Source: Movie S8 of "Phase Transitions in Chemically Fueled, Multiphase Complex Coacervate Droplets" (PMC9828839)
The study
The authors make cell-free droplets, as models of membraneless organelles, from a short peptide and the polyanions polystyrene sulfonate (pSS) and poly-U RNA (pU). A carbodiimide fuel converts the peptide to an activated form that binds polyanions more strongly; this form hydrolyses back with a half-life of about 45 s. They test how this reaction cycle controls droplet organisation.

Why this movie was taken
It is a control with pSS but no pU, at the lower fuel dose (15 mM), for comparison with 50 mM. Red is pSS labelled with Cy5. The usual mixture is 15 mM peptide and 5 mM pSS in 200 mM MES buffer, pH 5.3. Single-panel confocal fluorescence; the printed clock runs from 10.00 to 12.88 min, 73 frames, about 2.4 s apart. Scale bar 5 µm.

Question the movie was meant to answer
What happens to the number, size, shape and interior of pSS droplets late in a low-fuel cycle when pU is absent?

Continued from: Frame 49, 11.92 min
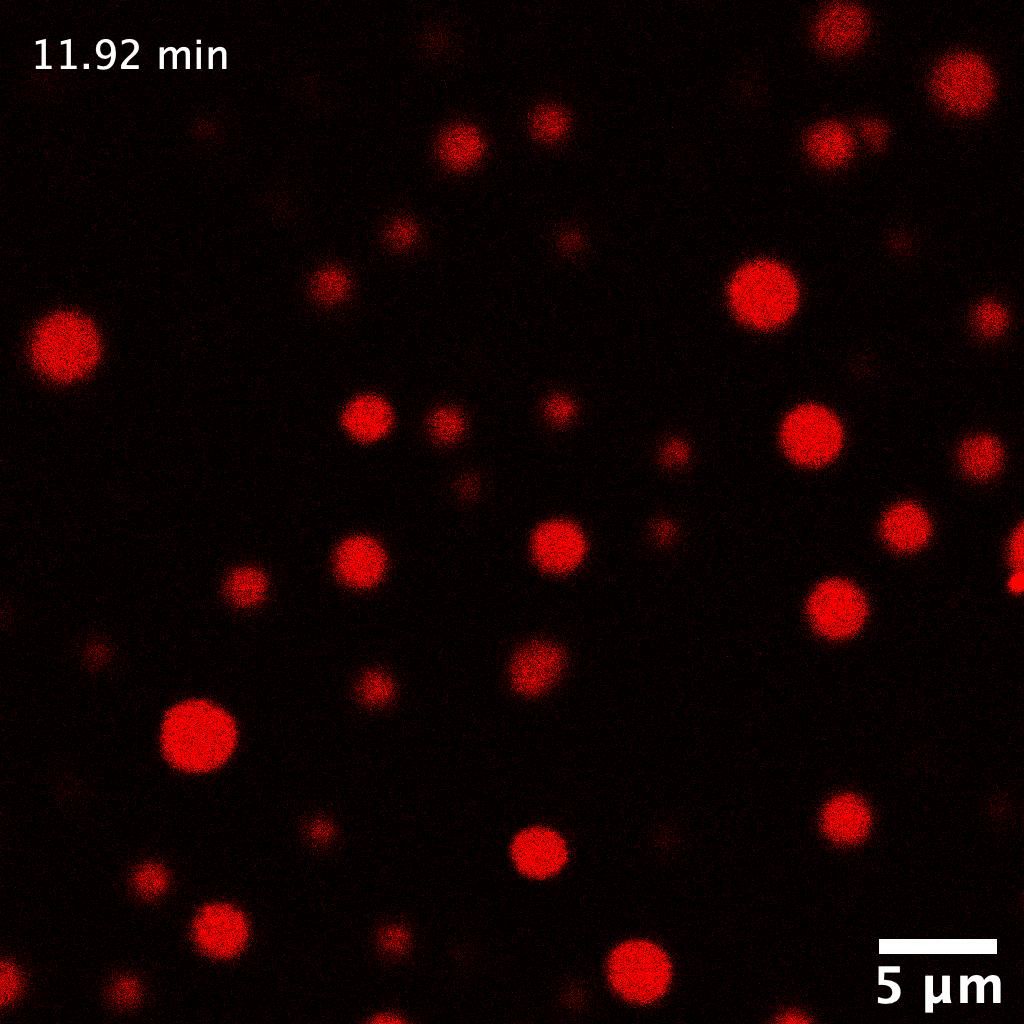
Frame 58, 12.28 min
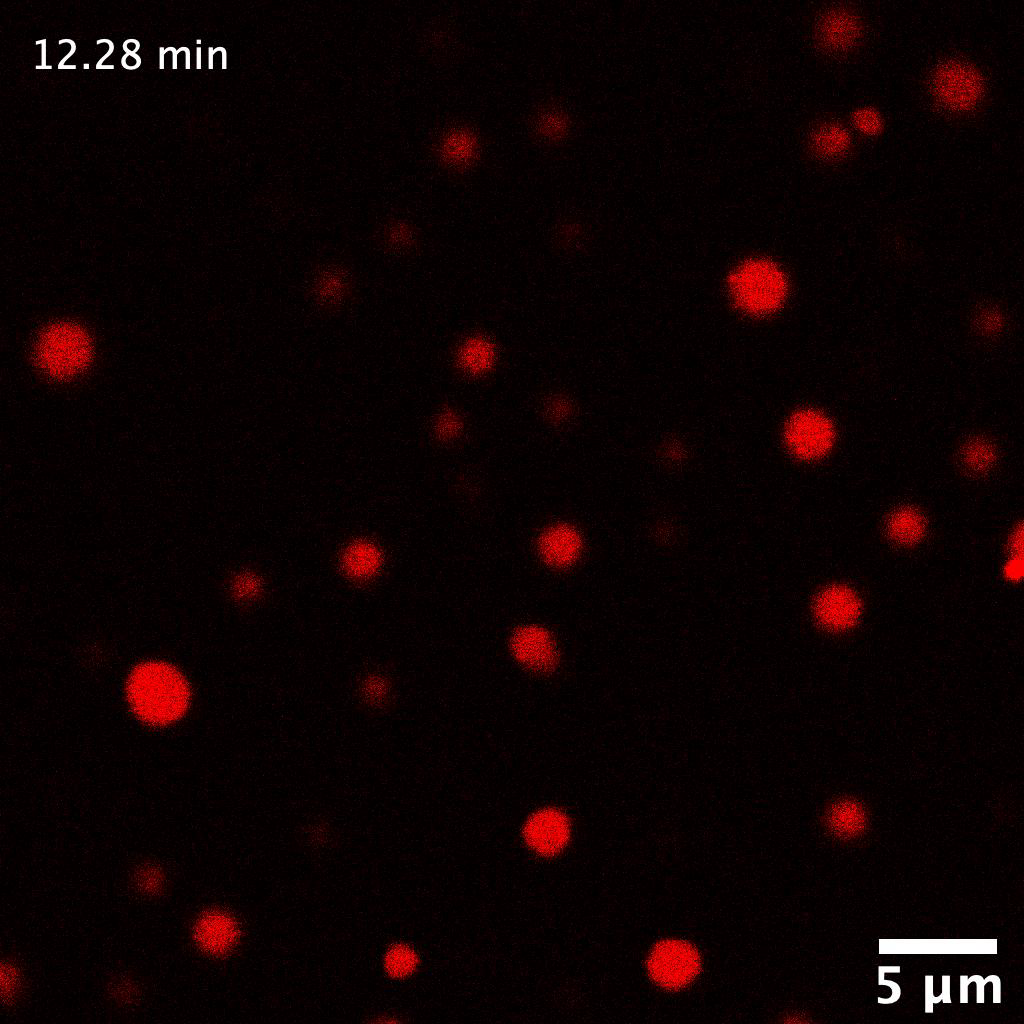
The stationary droplets appear to dissolve faster still, but the free ones do not. Most in-focus stationary droplets narrowed by 20–25% in 22 s, apparently losing 50–58% of their volume, an implied half-life near 20 s. Freely moving droplets narrowed by only 15–20%, half-lives of about 22–32 s, and the largest kept the pace of the previous interval. Droplets held on the glass probably sink below the imaged plane as they shrink, which exaggerates their loss. Loss also looks less proportional: large and medium droplets both narrowed by about 0.5–0.6 µm, so the smaller ones lost a larger share. Surface release may contribute, but the same depth bias could produce it.

Two tiny droplets, about 1.2–1.5 µm wide, became sharp and bright, one within about 2.4 s, probably by moving into focus. pSS therefore stays dense even in small remnants, and many fading discs probably lie out of plane rather than becoming dilute. Interiors show no vacuoles.

The blurred oval rounded within about 5 s and later moved as one body, supporting fusion, although a dimmer edge leaves completeness uncertain. One droplet wandered about 5 µm past a smaller neighbour without merging. The dense knob barely shrank beside its dissolving droplet.

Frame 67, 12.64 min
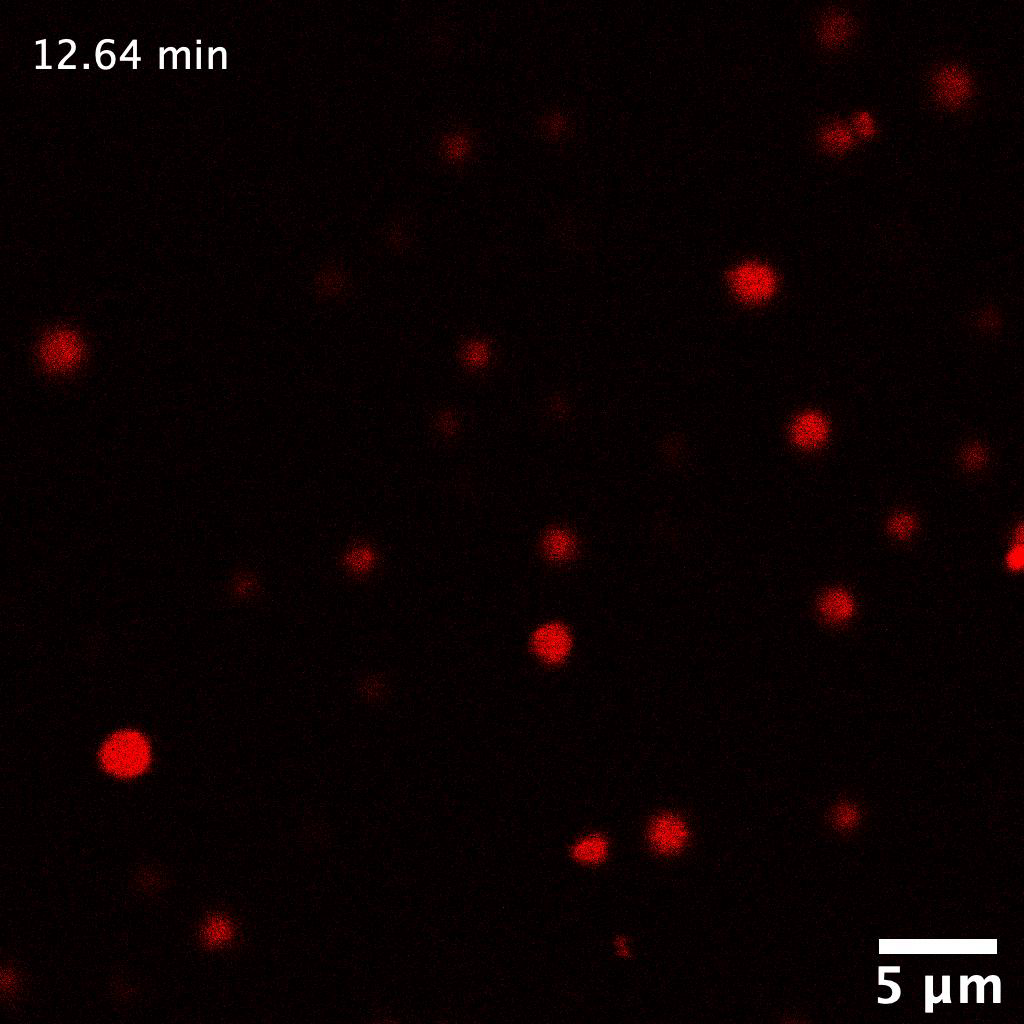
The droplets are now dissolving at their fastest yet, in the free ones too. The largest, which drifts freely, narrowed from about 2.6 to 2.1 µm in 22 s, losing roughly half its volume, with an implied half-life near 20 s. In-focus stationary ones narrowed by about a quarter, apparently losing closer to 60%, which sinking below the plane probably exaggerates. This fits activated peptide nearing the level needed to keep pSS condensed. Large and medium stationary droplets lost similar fractions, so these widths give no clear sign of surface-limited release. Discs clearly above background fell from about 34 to 23, but leaving the imaged plane could explain some losses, including that of one sharp tiny droplet.

Stationary droplets dimmed while free ones, including the largest, stayed bright and even. One mobile droplet near the bottom came to rest at about 12.56 min, probably catching on the glass, and dimmed from then on. This favours attached droplets shrinking below the plane over pSS becoming dilute. Interiors show no vacuoles.

No new fusion is visible. Shrinking and loss leave droplets farther apart, so contacts are probably rarer; near the top, a mobile small droplet met its neighbour without merging. The recent fusion product is now one sharp, round body, supporting complete fusion. A submicron, ragged remnant drifted in, its shape probably distorted by motion during scanning. The dense knob persists.

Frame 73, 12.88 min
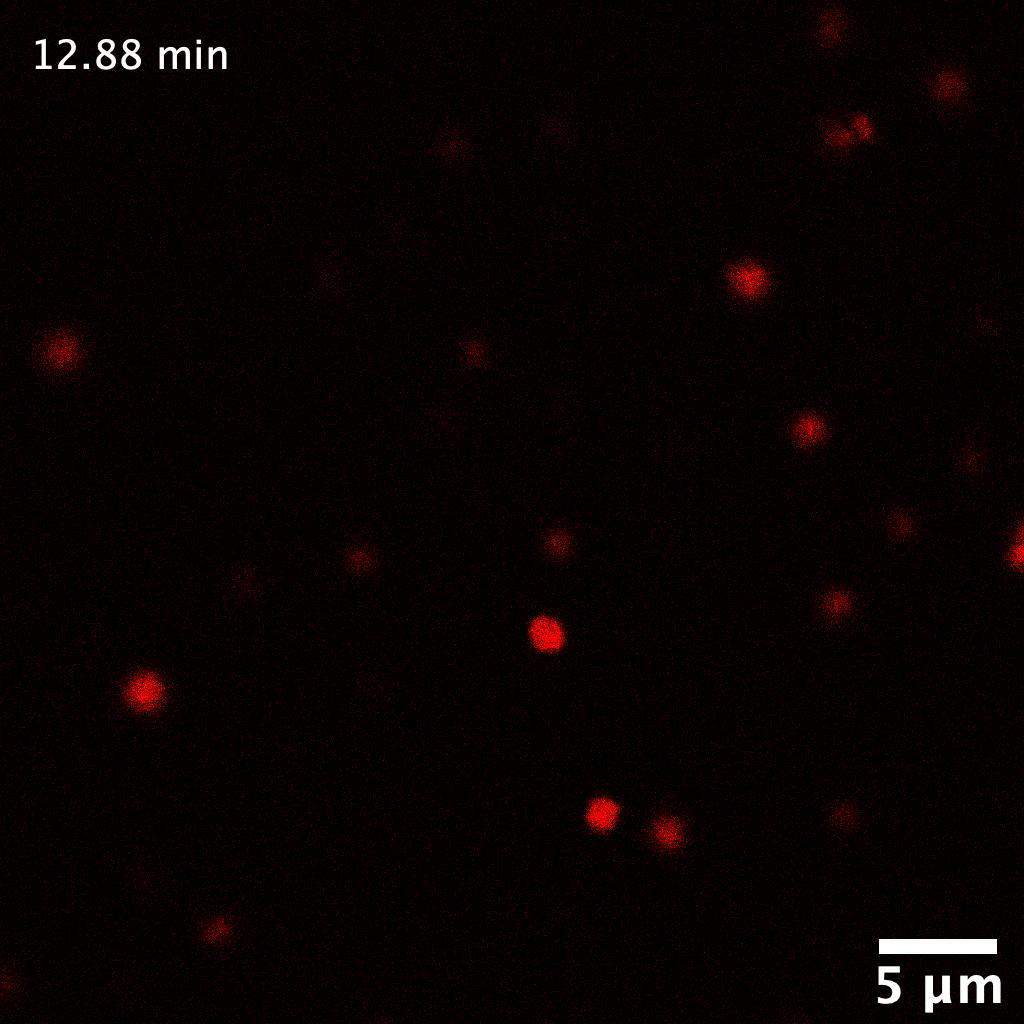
The last pSS droplets are still dissolving as the movie ends, with the cycle not quite finished. The freely moving droplet just below the centre narrowed by about a tenth in 14 s, losing roughly 25–30% of its volume. Its implied half-life, about 30–40 s, is slower than in the previous interval, but it sharpened slightly and is now only about 1.4 µm wide, so focus could hide part of the loss and no further acceleration is shown. It remains bright, nearly round and even, so pSS stays condensed in what survives, with no vacuoles.

The largest droplet nearly vanished, then returned sharp and bright within about 2.4 s, showing directly how movement in depth can mimic loss. Stationary droplets dimmed steadily, consistent with shrinking below the plane. The formerly mobile droplet now at rest near the bottom dimmed with them. Discs clearly above background fell to about 13. The ragged remnant disappeared, by dissolving or drifting away.

No fusion is visible: the small droplet near the top stays against its neighbour, unmerged. The dense knob has now dimmed too, so it may also be dissolving, although focus could explain this. Without pU, late low-fuel droplets here simply become fewer and smaller, most staying round and even.

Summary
These membrane-free droplets form when a cationic peptide condenses with pSS. Fuel keeps remaking an activated peptide that binds pSS more tightly, while hydrolysis removes it with a half-life of about 45 s. The Cy5 signal shows only pSS, so the fuel and peptide levels are inferred.

At 10.00 min, dozens of droplets were mostly 2–6 µm wide, and they then shrank throughout. Large droplets kept about 72–76% of their starting width at 11.24 and 40–50% at 12.28. At 12.88 stationary ones were near 25%, or about 2% of their volume, but blurred. The largest free droplet, still sharp at 12.80, kept about 37%. Its volume half-life shortened from over a minute to about 30 s by 12 min and 20 s near 12.5. Probably hydrolysis outpaced activation, and peptide and pSS left for solution. Until about 12 min, droplets also fused and rounded within seconds, which shows they were liquid, but fusion could not offset the loss. Free droplets stayed bright, while stationary ones dimmed, probably by shrinking below the imaged plane. At 12.88 min the last droplets were still dissolving.

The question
Without pU, late low-fuel pSS droplets become fewer and much smaller, and nearly all stay round with even interiors. Discs clearly above background stayed near 60 until about 11.2 min, then fell to about 34 at 12.28 and 13 at 12.88. No vacuole, core or separate pSS domain appeared; an empty pocket of 0.4–0.5 µm would have stood out, but a smaller or partly filled one might not. Exceptions were brief ovals during fusion, one ragged remnant and one droplet carrying a dense knob.

The movie answers clearly for size, shape and interior at this resolution; compare 10.00, 11.24 and 12.28 min. It answers partly for number, because fusion, dissolution and movement out of plane all remove discs. Complete dissolution is not shown, since droplets remain at 12.88 min. The effects of fuel dose and pU need the companion movies, and the dose here rests on the inferred file identity.

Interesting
1. Large and medium droplets followed nearly the same fractional shrinkage curve. Related single-droplet tracking found a volume decay constant independent of size and equal to that of hydrolysis (PMC9400878). Here the pace started near or below that rate but ended faster, even in free droplets. One explanation is a threshold: that study inferred about 0.6 mM activated peptide at nucleation, and droplet volume would fall faster than the peptide pool near such a limit. Confidence is moderate, as small droplets shrank proportionally faster and depth biases attached ones. Z-stacks of isolated droplets, alongside measured activated peptide, would test it.

2. The pSS signal inside in-focus droplets rose steadily, by about 19% in the largest free droplet between 10.00 and 12.28 min, while the background stayed flat. Peptide or water may leave faster than pSS, concentrating what remains. Confidence in the rise is good but in its cause low: related droplets become more fluid late in the cycle (PMC9400878), and depth or dye environment could contribute. Calibrated, unsaturated imaging with labelled peptide would test it.

3. One droplet's pSS-dense knob barely shrank until about 12.7 min, then dimmed, suggesting a slower-exchanging, perhaps gel-like aggregate. Confidence is moderate that it differs from the droplet, but low on its nature, with only one example partly cut off by the frame edge. Photobleaching recovery on knob and droplet, and filtering the pSS beforehand, would test it.

